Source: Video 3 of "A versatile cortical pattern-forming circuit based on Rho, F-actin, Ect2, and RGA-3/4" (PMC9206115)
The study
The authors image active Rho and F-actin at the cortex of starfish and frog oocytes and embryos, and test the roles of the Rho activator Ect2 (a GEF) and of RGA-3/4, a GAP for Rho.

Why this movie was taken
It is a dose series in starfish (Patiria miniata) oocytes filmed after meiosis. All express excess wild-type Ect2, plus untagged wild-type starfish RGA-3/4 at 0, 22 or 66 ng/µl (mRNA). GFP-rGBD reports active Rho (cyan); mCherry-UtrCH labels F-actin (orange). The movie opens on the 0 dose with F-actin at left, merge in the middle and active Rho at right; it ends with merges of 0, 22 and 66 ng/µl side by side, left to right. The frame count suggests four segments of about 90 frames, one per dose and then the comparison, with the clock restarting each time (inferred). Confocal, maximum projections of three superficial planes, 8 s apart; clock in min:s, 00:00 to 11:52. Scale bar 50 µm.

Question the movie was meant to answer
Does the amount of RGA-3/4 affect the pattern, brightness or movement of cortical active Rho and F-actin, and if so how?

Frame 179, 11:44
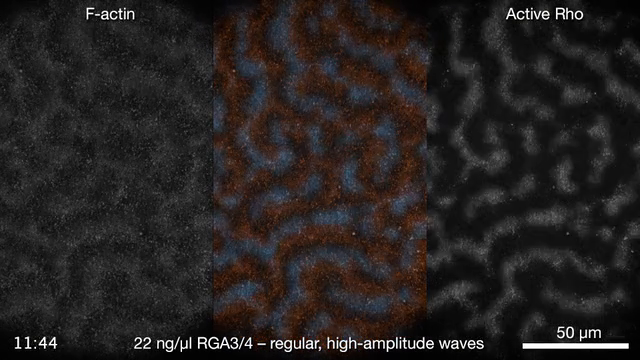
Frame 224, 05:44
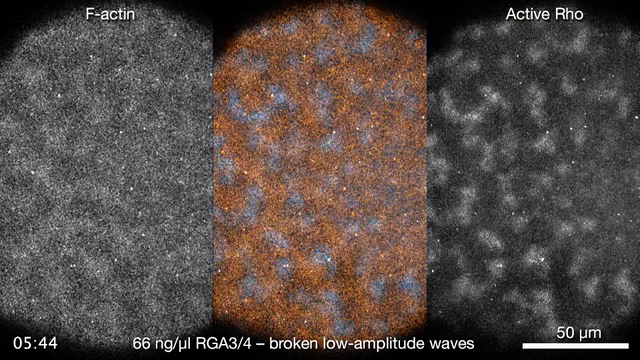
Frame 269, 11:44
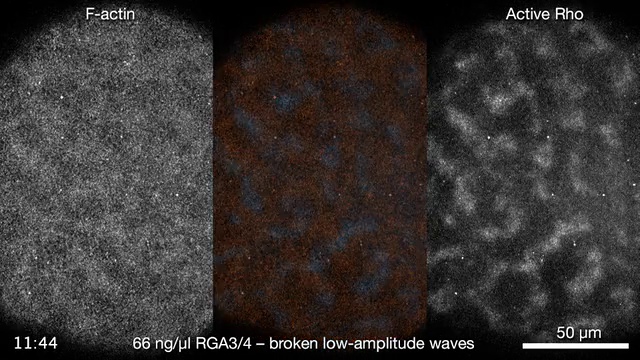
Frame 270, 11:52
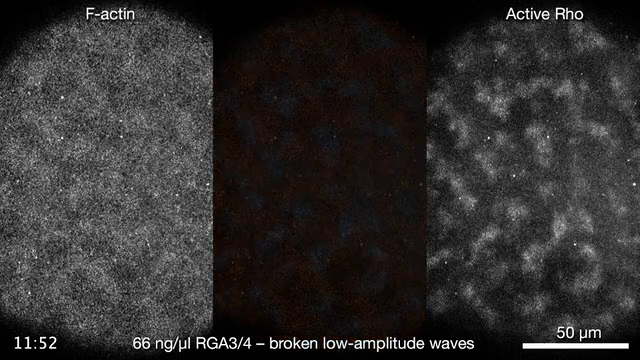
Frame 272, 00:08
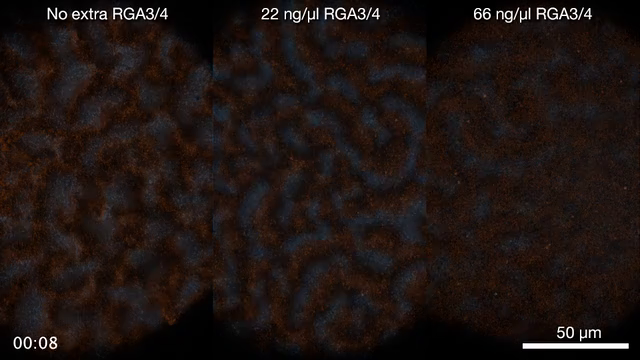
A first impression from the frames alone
The strongest-brake cell seems to hold a lasting wave source whose broken arc moves outward at about the same speed as in the 22 ng/µl cell. A U-shaped Rho arc around a central patch recurs at 00:40, 00:48, 01:52, 02:16, 03:20, 03:36, 06:00 and 07:20. If these times are folded on the 72 s cycle, the arc's lower limb sits nearest the central patch at phases around 40–48 s and about 10 µm farther out around 72–80 s. Moments several cycles apart fall on the same trend. By eye this gives roughly 0.3 µm/s, near the 0.2–0.3 µm/s noted at 22 ng/µl. Excess GAP would then lower pulse height and break fronts while leaving front speed and source timing largely unchanged. This is surprising if GAP mainly raises the firing threshold, which in simple excitable media should also slow the front (established expectation). The same layout is not recognised at 11:28, close in phase to 01:52, so the source probably drifted or was lost late.

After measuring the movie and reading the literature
Faint Rho waves circle fixed points, undiminished speed
In one starfish egg with the most added Rho brake, faint and broken Rho waves travel no slower than in the two less-braked eggs filmed, but the arc that seemed to spread from a central patch mostly reflects small spiral waves turning around nearly fixed points beside it.

First, the limits: one cell per dose, no GAP-dead control measured, and the cause is untested.

RGA-3/4 switches Rho off. At 66 ng/µl, Rho pulses are faint and fronts look broken. The first reader saw a U-shaped arc recur around a patch and proposed a lasting source sending fronts outward at an ordinary speed.

The recurrence is real. The arc returns every 72 s, and the two folded limb positions, about 10 µm and 32 s apart, are correct. What joins them is not simple outward travel. In unfolded kymographs the left part of the lower limb moves away from the patch in 9 of 9 fronts, and the right part moves toward it in 10 of 10. Around a point inside the limb the phase makes one full turn of the same sign in 93-94% of frames (69% on the smallest circle); at the patch itself it does not. Synthetic targets with noise do not produce this, synthetic spirals do. The simplest reading is a small spiral wave pivoting about a nearly fixed point, with neighbours of both signs. Farther out, beyond 14 µm, waves do leave the area on balance, so a source exists; it is the cluster of cores rather than the patch. It was not lost late: the core is traceable to about frame 263.

The speed claim survives for these cells. Wave-like regions give 0.25, 0.27 and 0.30 µm/s at 0, 22 and 66 ng/µl, with overlapping spread, and matched noise does not shift the estimate. Video 1 gives 0.21, 0.28 and 0.30 at 25, 75 and 200 ng/µl. In neither series does more GAP slow the fronts. The authors place starfish oocytes in a high-feedback range of their model, where speed may follow wavelength and period rather than an ignition threshold; that link is inferred.

A by-product: pattern memory after three cycles is 0.15 without extra RGA-3/4 and 0.63-0.64 at both doses, and Video 1 points the same way. Against a graded effect, core life does not rise from 22 to 66 ng (5.6, then 4.5 cycles), and a cell without added RGA-3/4 also gains long memory in latrunculin.

The paper plots kymographs, period, width and amplitude, and describes spirals and phase defects in frog and model. I found no starfish front speed or core lifetime by dose there. I rate it a new case of a known kind. A decisive test would track cores and speed in the 15-16 oocytes per dose behind Fig. S1F-H.

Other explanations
1. Target source at the central patch (first reader). For: outward 0.29 µm/s on the left in every fitted front; net outward flux beyond 14 µm. Against: inward below and above the patch, zero winding at the patch (r = 6) but lasting ±1 winding beside it; a synthetic target gives none. About 10%.
2. In-place blinking. For: nearly horizontal bands above the patch at x 80-95. Against: sloped bands elsewhere; standing and random-phase controls give apparent medians of about 2 and 0.7 µm/s, against 0.38 for the 66 ng cell with the same estimator. About 5% for the feature as a whole.
3. Noise or filter artefact. Against: visible in raw frames and time-unfiltered kymographs; filtered pure noise has memory 0.2 after one cycle against 0.87. About 2%.
4. Folding or sampling alias. Against: nine samples per cycle and continuous bands in unfolded kymographs. Folding did suggest the wrong direction for the right half. About 3%.
5. The speed ordering is cell-to-cell chance. Cannot be excluded: one cell per dose in both series. Video 1 gives the same ordering (0.205, 0.282, 0.299 µm/s at 25, 75, 200 ng/µl). About 25% for the upward trend; less for absence of large slowing.

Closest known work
PMC9206115 (source, opened) is nearest: same cells; dose effects on period, width and amplitude; spiral cores and phase defects in frog and model. Left as new: front speed and core persistence by dose in starfish. PMC8484676 (opened, passages read): Rho waves in Patiria oocytes with excess Ect2; lasting wave domains; in its model, stronger inhibition enlarges refractory regions and lowers Rho activity, and both extremes of inhibition give large spirals. Differs: no RGA-3/4 dose, no core lifetime or speed test in the passages read. PMC4905281 (opened, passages read): review of excitable Rho waves by Ect2 level; no GAP-dose speed. PMC12324453 (opened, passages read): Rho wave velocity in an artificial cortex when lipids, not GAP, are changed. Tan et al. 2020, Nat Phys (topological turbulence, starfish): seen only as a reference in PMC8484676, search did not find it; not opened, so it may already contain core lifetimes.

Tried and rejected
Target source at the patch: rejected by direction and winding, though net outward flux beyond 14 µm fits it. All-pixel speed medians (0.31, 0.30, 0.38 µm/s; 0.28, 0.28, 0.35) were set aside for wave-like regions because core neighbourhoods inflate speed; they show no rise from 0 to 22 ng. The excess at 66 ng is not reproduced by adding noise to 22 ng. Splices: dark frames only at segment boundaries; a small display jump near frame 223 and per-segment scaling make raw brightness unsafe. Drift: core positions move only a few px per cycle. A first Video 1 speed script failed and was rerun. Video 4: memory only; the earliest window (frames 5-105) straddles latrunculin addition, so it is not a clean untreated control. Not done: Video 2 (GAP-dead), core speed in Video 4, more oocytes per dose.

